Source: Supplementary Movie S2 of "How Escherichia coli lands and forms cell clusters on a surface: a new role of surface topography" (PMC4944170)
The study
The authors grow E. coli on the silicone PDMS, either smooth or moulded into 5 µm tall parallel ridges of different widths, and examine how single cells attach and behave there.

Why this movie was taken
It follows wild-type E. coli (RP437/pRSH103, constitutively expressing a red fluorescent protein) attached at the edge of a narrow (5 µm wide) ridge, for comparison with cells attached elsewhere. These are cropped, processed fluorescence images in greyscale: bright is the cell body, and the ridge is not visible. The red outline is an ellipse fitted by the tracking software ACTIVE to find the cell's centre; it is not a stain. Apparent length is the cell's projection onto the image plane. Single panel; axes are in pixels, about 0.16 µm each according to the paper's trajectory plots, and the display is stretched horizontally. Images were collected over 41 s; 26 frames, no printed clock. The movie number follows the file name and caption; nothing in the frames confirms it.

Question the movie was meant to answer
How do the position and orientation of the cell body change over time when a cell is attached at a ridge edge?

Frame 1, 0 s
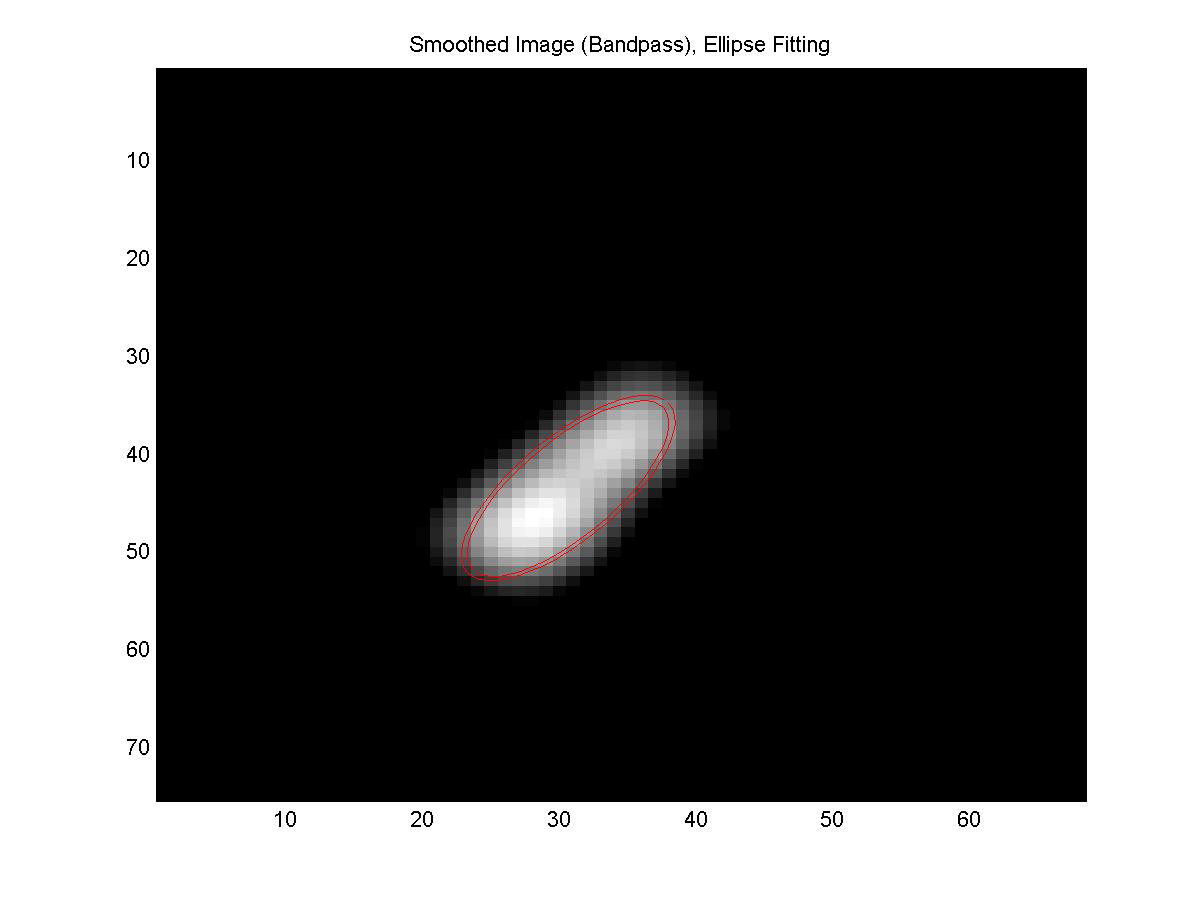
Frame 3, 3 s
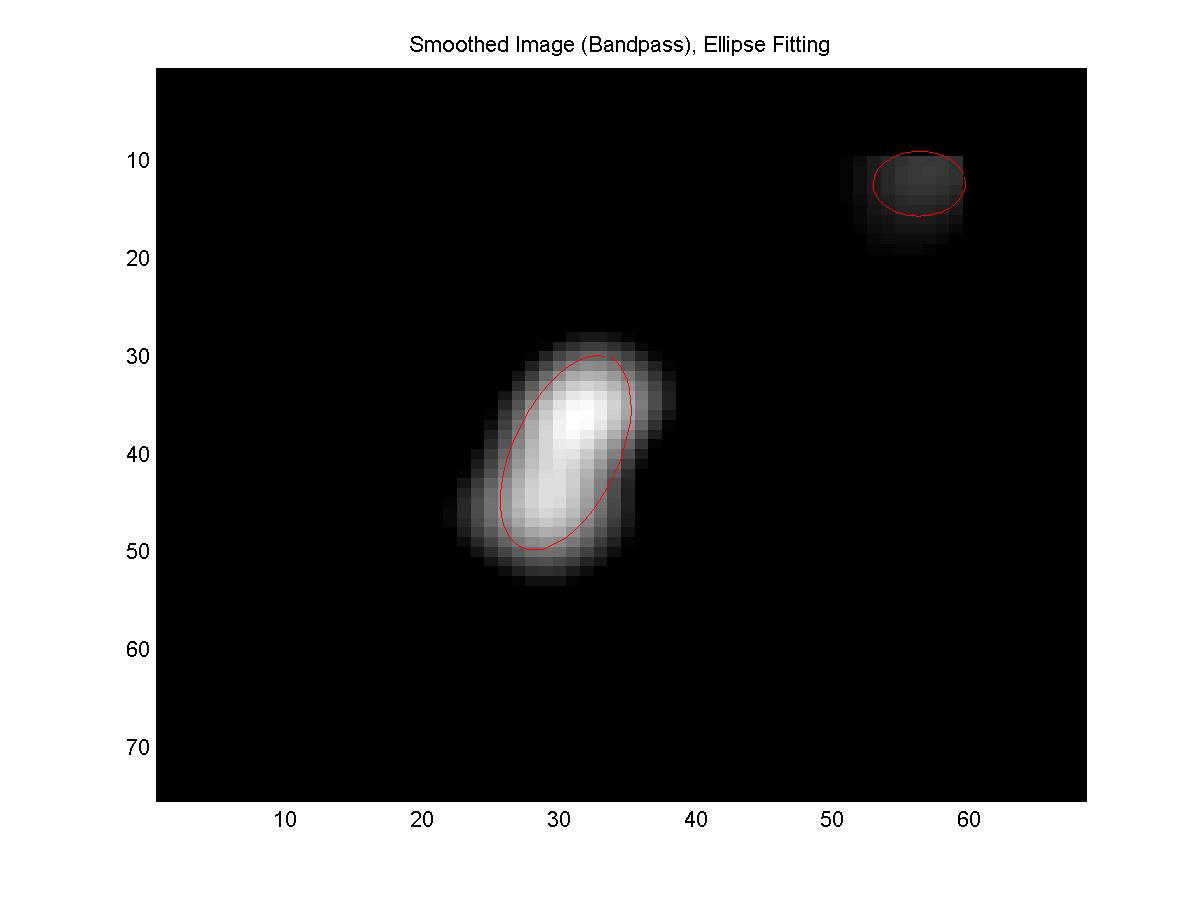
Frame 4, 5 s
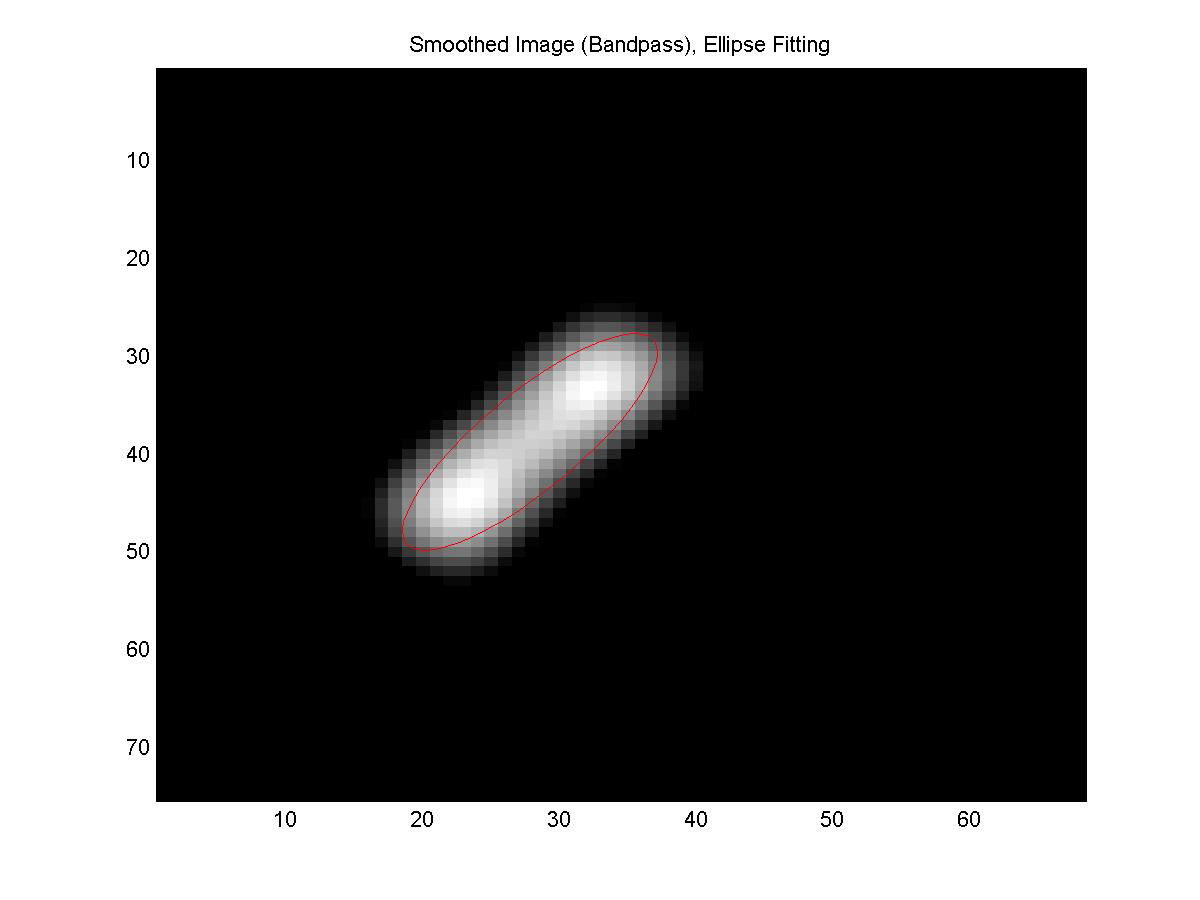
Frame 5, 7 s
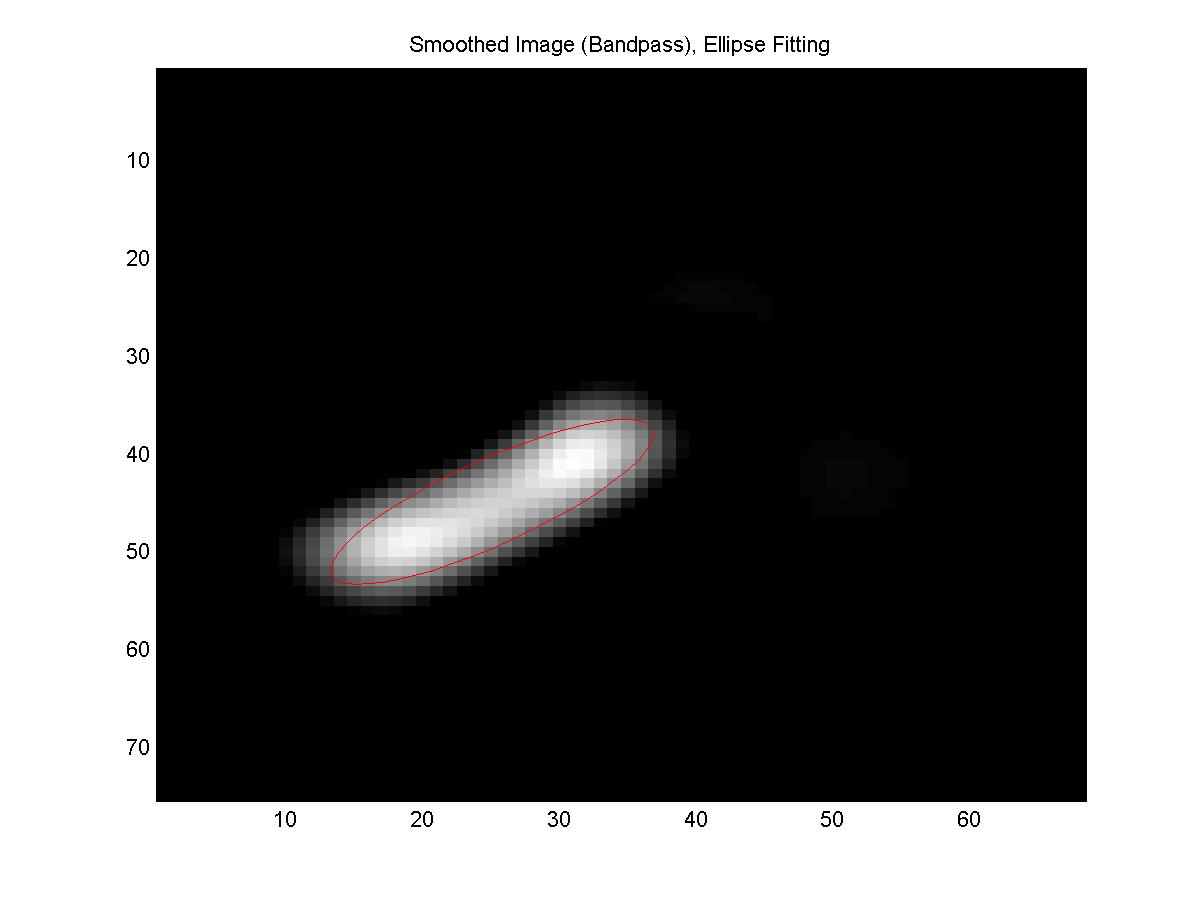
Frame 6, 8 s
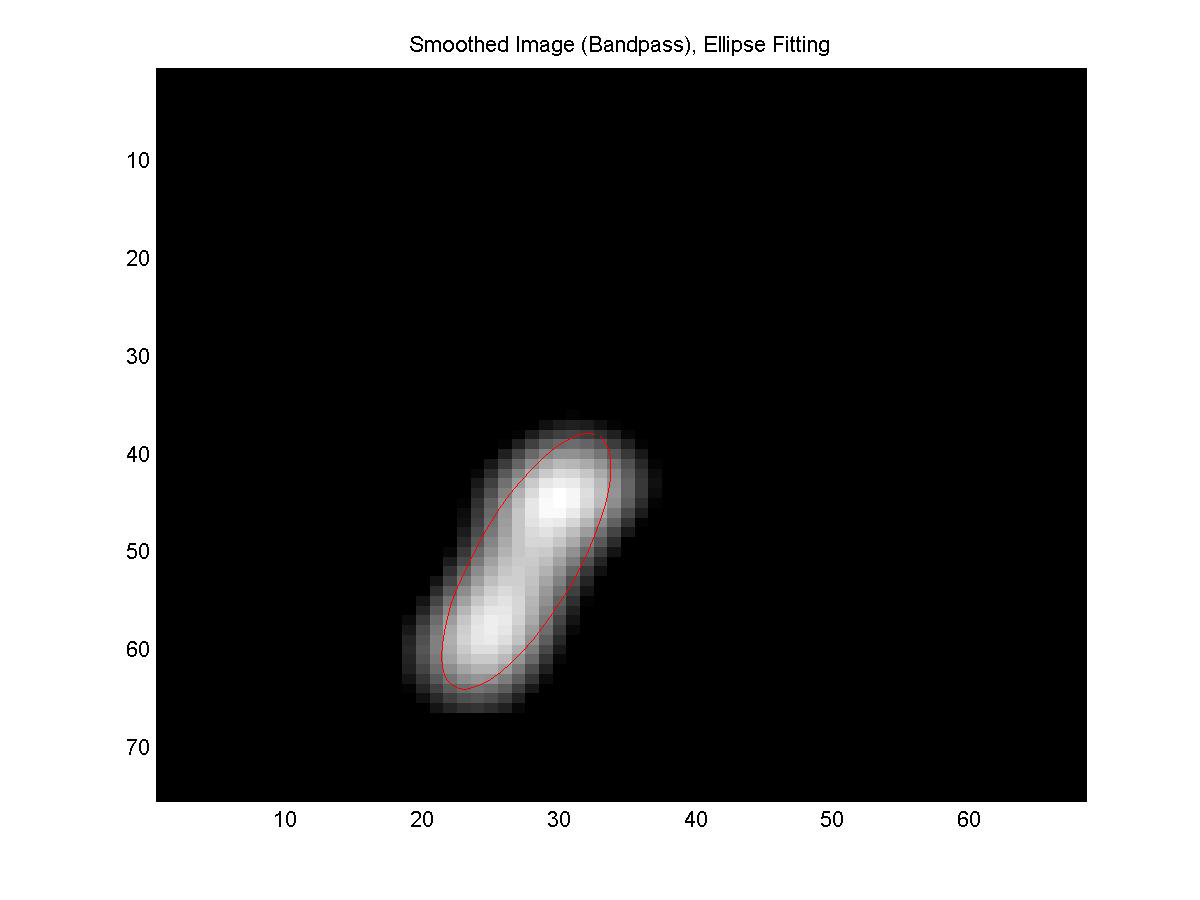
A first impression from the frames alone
One pole stays near a common site for most of the movie, although single steps look unhinged. Seen: I read both ellipse ends by eye in the 16 samples with a clear axis, leaving out the near-upright samples, the excursion at 15-25 s and the last frame. The near pole scatters about 0.7 µm rms around one place and the far pole about 1.4 µm. The upright spots at 15, 23, 25 and 34 s also lie within about 1 µm of that place. Inference: this fits one loosely held pole on a tether with roughly 0.5-1 µm of slack. The notes judged the pivot step by step, or by the centre's distance from a pivot. Tilt changes that distance even when a pole is held, so they may have overstated repeated slipping. Caveats: ends were read by eye, the more confined side was chosen after looking, and 41 s does not fit (the site lies well inside the body, about 1.5 µm from the nearer pole).

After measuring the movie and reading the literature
A tumbling bacterium stays loosely leashed by one end
In one E. coli cell at the edge of a silicone ridge, the body seems to tumble irregularly, but in most images one end lies within about a micrometre of a common place while the other end swings about twice as far, as if that end were on a slack leash.

One cell, 26 samples: nothing here speaks for ridge-edge cells in general. Pole identity, the nature of the tether and tilt direction could not be tested, and no second edge cell was available.

The body reorients abruptly between samples 1.6 s apart. The first reader proposed that one pole nevertheless stays near a common place. I remeasured both ends from native pixels. In 16 clear-axis samples the upper-right end scatters 0.74 µm and the lower-left end 1.36 µm rms. The upper-right end lies within 1 µm of the site in 12 of 16 samples, the lower-left in 0 of 16. Threshold, omitted frames and block resampling change this little. Two uninterrupted segments show it separately (p = 0.015 and 0.0002), and a site learned from frames 1-9 predicts the near end in frames 16-26 to 0.74 µm, against 1.97 for the far end. The observation is real.

Its size depends on leaving out the excursion. Over all 26 samples the values are 1.52 and 1.97 µm, and time shifts give only p = 0.08. In frames 10-15 the lower-left end is the nearer one. A search over all label exchanges picks just this block (permutation p = 0.001, time shift 0.04). Near-end-on images bracket the lean, so the body may have swung over about one held pole (inference). The fit is imperfect. The outer end lies within 1 µm of the site in 3 of 4 leaning frames, but the end corrected inward for blur lies 1.8-3.0 µm away in all four. Temporary slipping, or poles taking turns, therefore remains possible.

On top of a wide ridge, the control cell keeps a point near one pole to 0.28-0.59 µm in windows of equal length, with the best pivot beyond the body end. The edge cell is held more loosely. Its held end drifts, exceeds 1 µm from the site in 8-10 of 26 samples even after label exchange, and misses at 41 s. The proposed slack of 0.5-1 µm is too small.

The paper says cells mostly touch down with one pole first, draws a filament at one end (Figs 4a, 7b) and marks one tether point, but follows only the centre and calls the orientation changes random. Nothing I opened compares the poles. Fig 4h could not be matched to this movie.

So this is probably an ordinary loose polar attachment where the authors stressed irregularity. What is new is the end-by-end measurement; the cause is untested.

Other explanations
1. Slipping or migrating polar attachment, including temporary displacement at 15-23 s. About 0.25. For: autocorrelated position and a 2.3 µm step between frames 8 and 9; inset ends 1.8-3.0 µm off in 4 of 4 excursion frames; 41 s. Against: return to nearly the same site (about 0.2 µm) and out-of-sample prediction. Cannot be separated from a slack tether at 1.6 s.
2. Poles taking turns near the site. About 0.2. For: lower-left image end nearer in frames 10-15 (6 of 26). Against: near-end-on frames at 15 and 23 s bracket this, so one pole swinging over suffices. A polar marker would decide; not available.
3. Mid-body attachment. About 0.1. For: the 41 s frame; all-frame preference for the pole is weak (leave-one-out 1.64 centre, 1.52 pole); all-frame inset bootstrap 0.3-1.88 but 1-25 reaches 0.0. Against: pivot 0 outside the bootstrap interval in the selected frames; centre predicted worse than near end (0.99 against 0.74 µm). An off-centre point near the pole is not excluded.
4. Untethered rod with independent centre and axis. Under 0.05. Permutations reject it; the time-shift tests of pole scatter reach only 0.06-0.12.
5. Selection or end-reading artefact. Not the whole cause: asymmetry is present in both unselected segments and at four thresholds. It does set the size (twofold against 1.3-fold) and the fit of the excursion.

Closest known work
Nearest: PMC4944170 (source, opened). Same: an attachment at one end with a filament is drawn (Figs 4a, 7b) and a single tether point assumed. Left as new: the two ends of this cell measured separately, the unequal scatter, and a possible swing-over.
PMC4817248 (passages opened): P. aeruginosa tethered by flagella, rotation centre taken as the mean centroid; no end-by-end scatter in those passages.
PMC6855561 (passages opened): flagellum-tethered P. aeruginosa spin, then lie down or detach; no tether slack in those passages.
PMC5491521 (passages opened): bacteria on glass vibrate on multiple reversible tethers; whole-cell positions, not ends.
Reference 43 of the source (tethered E. coli nearly parallel, P. aeruginosa 0-90°) is known only through the source text. Tethering papers recalled from memory were not found by search, so prior pole-resolved work may exist.

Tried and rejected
Registering S2 centres to Fig 4h with uniform and anisotropic scaling: no better than random clouds. Correlating S2 length, tilt or in-plane angle with Fig 4i, forwards and reversed: |r| at most 0.23. Intensity asymmetry as a pole marker: 0.9-1.25, changing sign, no use. Full 3D rod fit not attempted: height and tilt sign are unobservable in autoscaled frames; pivot-fraction, leave-one-out and train/test comparisons used instead. Swing-over as a clean fit to the reader's 0.5-1 µm tether: rejected, since inset ends miss the site in 4 of 4 excursion frames. Ridge not visible, so confinement by the wall was not interpreted.

